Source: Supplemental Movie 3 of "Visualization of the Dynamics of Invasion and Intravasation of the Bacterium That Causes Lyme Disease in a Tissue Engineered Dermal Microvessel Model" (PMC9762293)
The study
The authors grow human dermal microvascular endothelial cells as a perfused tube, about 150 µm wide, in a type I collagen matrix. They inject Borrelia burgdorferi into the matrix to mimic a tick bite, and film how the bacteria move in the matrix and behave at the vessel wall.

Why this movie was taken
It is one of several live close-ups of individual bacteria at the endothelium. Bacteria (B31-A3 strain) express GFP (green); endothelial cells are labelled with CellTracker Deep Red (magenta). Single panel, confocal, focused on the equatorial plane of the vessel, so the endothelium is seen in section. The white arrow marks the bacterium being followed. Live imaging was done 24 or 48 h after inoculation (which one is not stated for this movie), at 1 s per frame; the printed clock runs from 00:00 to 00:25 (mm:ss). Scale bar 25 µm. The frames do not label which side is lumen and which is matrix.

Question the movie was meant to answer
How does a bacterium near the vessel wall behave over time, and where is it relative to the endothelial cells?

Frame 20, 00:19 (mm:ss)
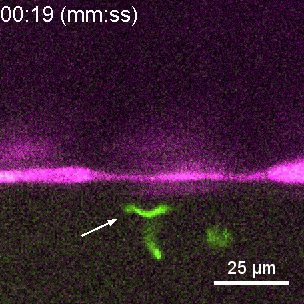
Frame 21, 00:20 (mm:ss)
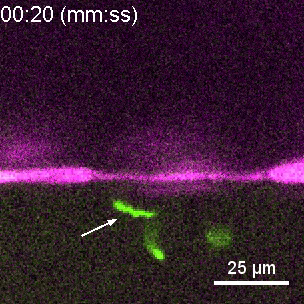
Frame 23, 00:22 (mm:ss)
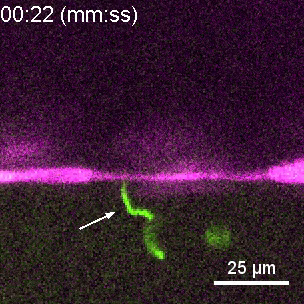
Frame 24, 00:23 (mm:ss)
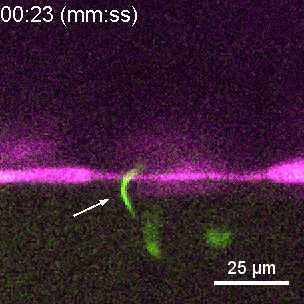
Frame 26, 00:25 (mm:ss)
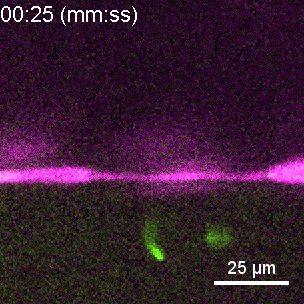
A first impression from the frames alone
The bacterium passes the sheet in one uninterrupted run, about as fast as its fastest matrix run, through a curve that stays fixed in space. Frames show: the tip is about 1 µm short of the sheet at 22 s, visibly beyond it at 23 s and about 14 µm along the far side at 24 s. That is roughly 7-8 µm per second at the front, while the rear advances a similar 6-7 µm per second. No pause is seen at the sheet at 1 s sampling. The speed matches the bacterium's run along the wall at 18-19 s (about 8 µm), and net progress in the collagen was mostly slower. The bend on the matrix side and the crossing point stay within about 1-2 µm while the body slides through them. Inference: the curve belongs to the surroundings (a pore, a slit or a fibre edge), not to the bacterium, and the endothelium may resist no more than collagen does. A pre-existing or very compliant opening would explain this better than digestion or slow signalling-driven opening. Overlap in projection is not excluded.

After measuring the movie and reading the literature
Lyme bacterium slips through vessel wall at swimming speed
In one of four filmed crossings, a Lyme bacterium slid through one spot in a vessel lining in about two seconds at roughly normal swimming speed, as the paper already reports; the other three crossings were interrupted.

A Lyme bacterium works back and forth just under a vessel lining, then goes through it. The first reader said that it passes without pausing, as fast as its quickest matrix run, along a curve that stays put. This was so in one of four labelled crossings, and only in part.

Untested first: without a z-stack, a junction label or faster frames, the route and the nature of the opening are inference. The one general test I could run, whether other crossings share the fixed track, did not support it.

What is seen: the lining is stable to 0.15 pixel. At 22 s the tip is about 1 µm short of the sheet's edge; at 23 s it is about 5 µm past the midline; at 24 s its bright part is 8 µm past, with a faint end near 15-16 µm. The rear advances 6.6, then 7.0 µm. Successive centrelines agree to 0.2-0.35 µm on average, where a rigidly carried shape would miss by 2-3.6 µm. The body does slide along one track.

Against the reading: visible length grows from 17.5 to about 23 µm, so tip speed is inflated. Between 21 and 22 s the rear stood still while the front swung to a new line, so the run is two intervals. The 18-19 s step was faster (9.6 µm). In collagen the body mostly follows its own line too, so the curve need not belong to the wall.

Movie 5 stays at a gap for about 20 s, Movie 4 enters and withdraws, Movie 6 shuttles and lingers. Crossing position holds to 0.7 µm in Movie 6, is weakly tested in Movie 5, and ranges over 3.7 µm in the blurred Movie 4. So the claim that endothelium resists no more than collagen cannot be general. The emerged part points right, the drawn flow direction, in all four, so flow may shape the luminal half (inference).

The paper already makes the main argument: fast, consistent with swimming, 2-4 s per cell, through normal junction gaps. Fig 3a shows this event, "over 2 s"; Fig S4 shows 7 µm/s is ordinary near the wall. The nearest outside work reports 10.8-minute escapes in mice and a route through cells in culture.

Best reading for this event: swimming through an existing or compliant gap, about 70%. A thin cell or overlap within the 4.3 µm focal depth is not excluded. Only the measured slip is new; interest is low.

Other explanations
1. Transcellular passage through a thin part of one cell: would look equally thin and dim, since CellTracker does not mark junctions. Against: two-second transit and the paper's dye-minimum profiles (4 examples), which share that limit. About 15%.

2. Projection overlap, the body passing above or below the curved wall: depth of field is about 4.3 µm and the luminal end leaves focus. Against: sharp crossing segment, smooth continuous path, disappearance at 25 s as expected if carried off. About 10%.

3. Rigidly bent body carried along: rejected for this event (0.2-0.35 against 2.1-3.6 µm).

4. Curve fixed by a slit or fibre, against generic track-following in gel: not separable, because collagen steps show similar slip.

5. Digestion or slow signalling-driven opening during the pass: unlikely over two seconds. Earlier priming during about 13 s near the wall, or by other bacteria, is untested.

6. A dwell at the sheet shorter than 1 s: not excluded; probably a few tenths of a second at most (inference).

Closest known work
Nearest: PMC9762293 (opened; source). Same event, same speed argument, same gap interpretation. Left as new: only a measurement of low sideways slip in this one event.

PMC2408724 (opened, passages): in mice, escape averages 10.8 min at 3.4 µm/min, fast at start and end, reciprocal motion between, 83% at junctions; the endothelium is argued to be a significant barrier. Opposite direction and slower net passage.

PMC11792520 (opened, passages): human microvascular monolayers; transcellular route involving Cdc42/Rac1. Disagrees with the junction route.

PMC7434897 (opened, passages): Leptospira reverses more when one end enters agar, trial and error; like Movies 4-6 more than this pass.

PMC7921401 (opened, passages): adhesins aid Borrelia motility in ECM gel; contrasts with inert passage.

PMC6609767 (abstract only): bacteria in mucus burrow tunnels and retrace the same track; general analogue of path reuse.

PMC12546650 (abstract only): paracellular and transcellular entry into lymphatics at the bite site.

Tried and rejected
First tracing script failed on a library attribute and was rerun. Drift and duplicate frames excluded. Rigid-shape null rejected here. Dye loss at the crossing: none above noise. Row-wise green maxima partly catch the printed arrow or neighbours, so they were used only with viewed frames. My earlier claim that the crossing spot repeats in 3 of 3 other movies is withdrawn: the direct test supports it in Movie 6, weakly in Movie 5, and not in Movie 4. That tracing splits the body at the sheet in Movie 5 frames 21-24, and rear steps above 20 µm in Movie 6 (frames 34-36) are end-swap errors; neither is used. Tip speed dropped as the main figure because projected length grows. One search for path-following in gels gave only general analogues.

